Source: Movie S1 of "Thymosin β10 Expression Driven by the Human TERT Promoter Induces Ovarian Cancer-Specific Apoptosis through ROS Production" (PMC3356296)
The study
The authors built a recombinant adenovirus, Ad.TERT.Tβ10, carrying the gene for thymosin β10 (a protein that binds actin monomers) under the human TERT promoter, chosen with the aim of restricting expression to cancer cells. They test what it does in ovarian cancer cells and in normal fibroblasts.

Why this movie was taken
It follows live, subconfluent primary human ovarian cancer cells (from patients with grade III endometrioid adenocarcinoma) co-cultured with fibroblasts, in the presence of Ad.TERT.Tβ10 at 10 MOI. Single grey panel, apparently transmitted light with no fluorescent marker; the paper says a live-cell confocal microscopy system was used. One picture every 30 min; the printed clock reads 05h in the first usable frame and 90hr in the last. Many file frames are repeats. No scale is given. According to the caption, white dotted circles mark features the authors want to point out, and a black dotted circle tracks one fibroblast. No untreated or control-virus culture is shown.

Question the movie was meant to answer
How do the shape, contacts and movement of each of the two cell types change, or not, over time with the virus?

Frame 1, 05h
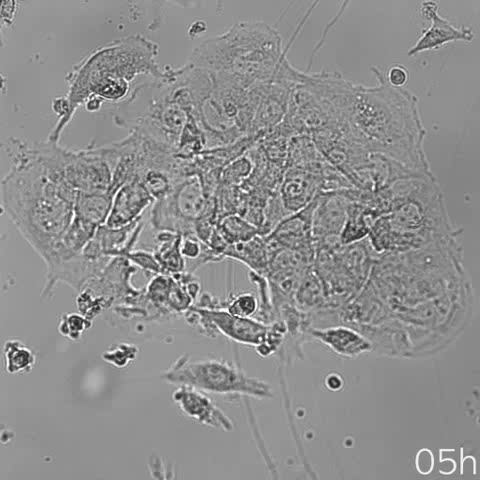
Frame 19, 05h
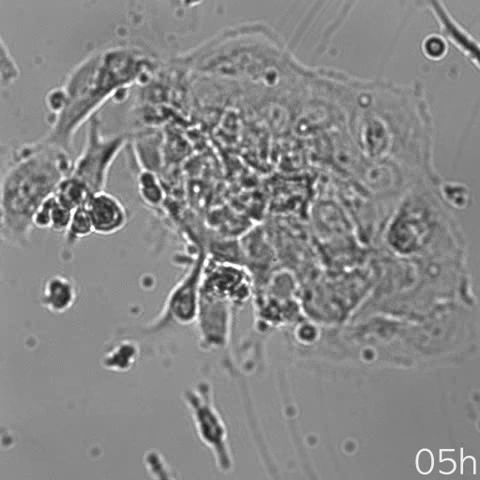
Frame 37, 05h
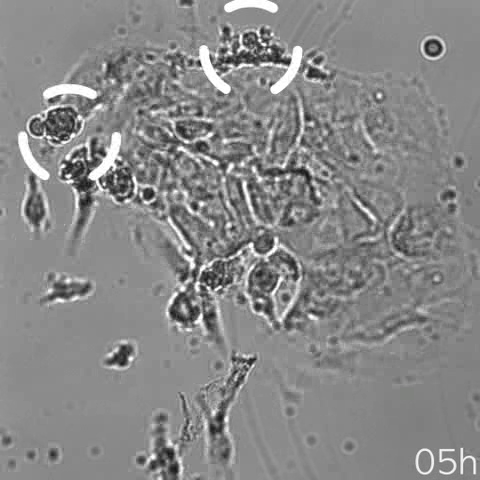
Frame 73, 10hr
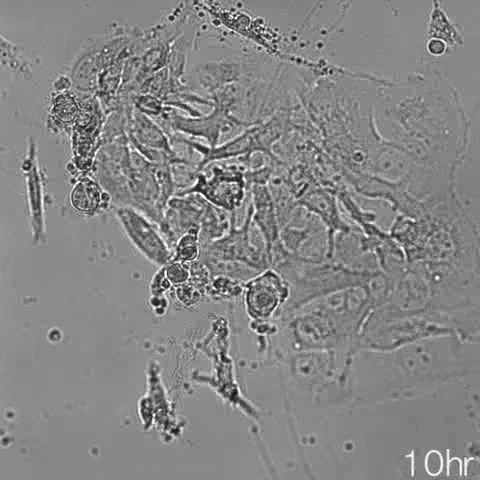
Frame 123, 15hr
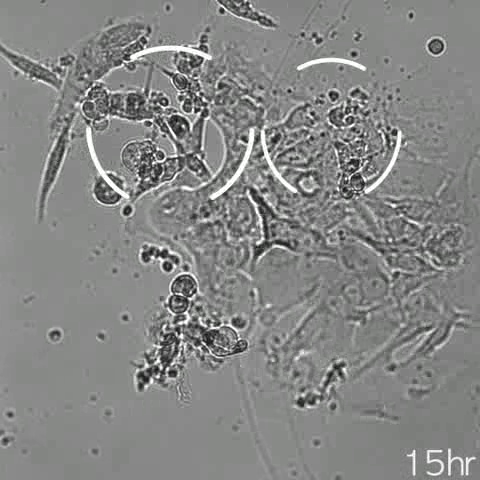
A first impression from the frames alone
Carcinoma collapse starts almost at once, possibly too early to be a transgene effect. Seen: within the 05h label the gap tears, bridging cells ball up and bleb, and a smooth upper lamella becomes a dark beaded row. Some blebbed cells are already present in frame 1. Established: a delivered gene must enter the nucleus, be transcribed and accumulate as protein, and an actin-monomer binder needs a substantial dose to shift the monomer pool. Inference: if the clock starts at infection, the earliest losses may reflect prior damage, viral entry, imaging stress or transfer to the stage. The later sheet-wide failure would then be a second process, and the movie may mix two causes of collapse.

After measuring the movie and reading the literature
Early cell loss, cause unproven
In this single film, one side of a cancer cell island tears open and one stretch of its upper edge breaks into beads within about three hours of the first image, but no control was filmed, so neither the delivered gene nor any other cause can be shown for this early loss.

The cause of the early loss cannot be tested here: there is one film, one island, no filmed control and no early measurement of the delivered protein. What can be tested is whether the loss is real, and it is.

The file has 173 distinct pictures, about ten per clock label. Figure 5B prints what looks like the first picture as 5 h. From there, two of two early losses named by the first reader are present. The left side of the island opens from 1% to 20% cell-free in two intervals and to 30% by about 8 h. Blurring the first picture to match each later one produces at most 6.5% on that side, yet reproduces the slight change elsewhere, so the gap is not a focus effect. The upper margin, smooth until frame 25, becomes a dark beaded row by frame 29, also when the drawn circle is masked. The first three hours are the largest three-hour loss of 64 windows, though only slightly ahead of the one near 23-27 h.

The culture was not intact at the start: blebbed cells and small gaps are already there, on the side that tears. Focus also drifts strongly in the first hours and partly recovers by about 12 h. These make pre-existing damage, perhaps with handling, the most likely single explanation, at about 40%. Two facts oppose it: the margin loss lies away from the damage, and of four isolated spindle cells only one clearly rounds and one shortens in the first half hour. I therefore withdraw that rounding as support.

Early action of the gene stays possible at about 28%, since the first picture is probably five hours after virus; the paper shows the protein in co-culture only at 24 h. Toxicity of the vector itself deserves more weight than the text gives it. Figure 4B shows the LacZ control virus greatly raising annexin staining in the 2774 line, and Figure 3A shows reduced migration, although Figure 6C shows no significant loss of viability and LacZ co-cultures were reported healthy at seven days.

That two separate processes caused the collapse is not shown; deaths near 17-18.5 h fit scattered loss as well.

The paper already arrows both features in its 10 h panel. What is added is the earlier onset and the caveats on attribution. No opened paper settles whether 5-8 h is too early for the gene. Filmed untreated and LacZ-virus dishes, and tagged protein followed cell by cell, would.

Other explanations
A. Early transgene action, about 28%. For: the paper reports apoptosis of primary cells at about 10 h, and the first image is printed 5 h. Against: Tβ10 in co-culture is shown only at 24 h; damage precedes frame 1; no single-cell timing.
B. Vector toxicity independent of transgene, about 17% (raised). For: Fig 4B shows control virus Ad.TERT.LacZ lowers live 2774 cells from about 85% to about 46% and raises early apoptotic cells from about 5% to about 37%, starred; Fig 3A shows migration down to about 72%, starred (values read by eye). Against: those are 2774 cells, day 2 in Fig 4B; LacZ alamarBlue is about 100% and caspase about 125% unstarred; LacZ primary co-cultures reported well at day 7.
C. Ordinary turnover and pulling by motile cells, about 13%. For: spindle cells move through the gap. Against: beaded debris does not respread.
D. Focus or display artefact, about 2%. Against: blur-matched control and persistence after focus returns.

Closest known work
Nearest, opened: PMC3356296 (source). Same film and same two features, already arrowed. Left as new: measured onset at about 5.5-8 h on the printed clock, the blur-matched control, and the note that damage and focus drift are present from the start. These are caveats, not new biology.
PMC5333068, opened (selected passages): replication-defective adenovirus GFP in primary airway cells below replicating vectors to 48 h; blebbing death described for replicating vectors. Different promoter, cells and dose, no 5-8 h data, so it does not test 'too early'.
PMC11345542 (abstract only): adenovirus-linked ROS and apoptosis in HEK293; a lead for rival B. PMC6838936 (abstract only): phototoxicity as a time-lapse artefact.
Searches gave no matching early-collapse report.

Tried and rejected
Splice or long gap between frames 1 and 7: edge correlation 0.654 is 22nd lowest of 172, next interval 0.662; no evidence. Fixed-strength blur of frame 1 raised left free area to as much as 27% at the default threshold (44% at the loosest), which went against the gap; at blur strengths matched to the real frames it reached only 6.5%. Rounding of isolated cells as evidence of handling stress: withdrawn, 1 of 4 clear plus 1 partial. Unmasked margin contrast replaced by circle-masked dark share. Whole-field texture coverage showed no clear loss (0.746 to 0.690 at frame 29, back to 0.727) because halos fill the gap. Automatic single-cell shapes merged touching cells. Debris A after frame 79 discarded.

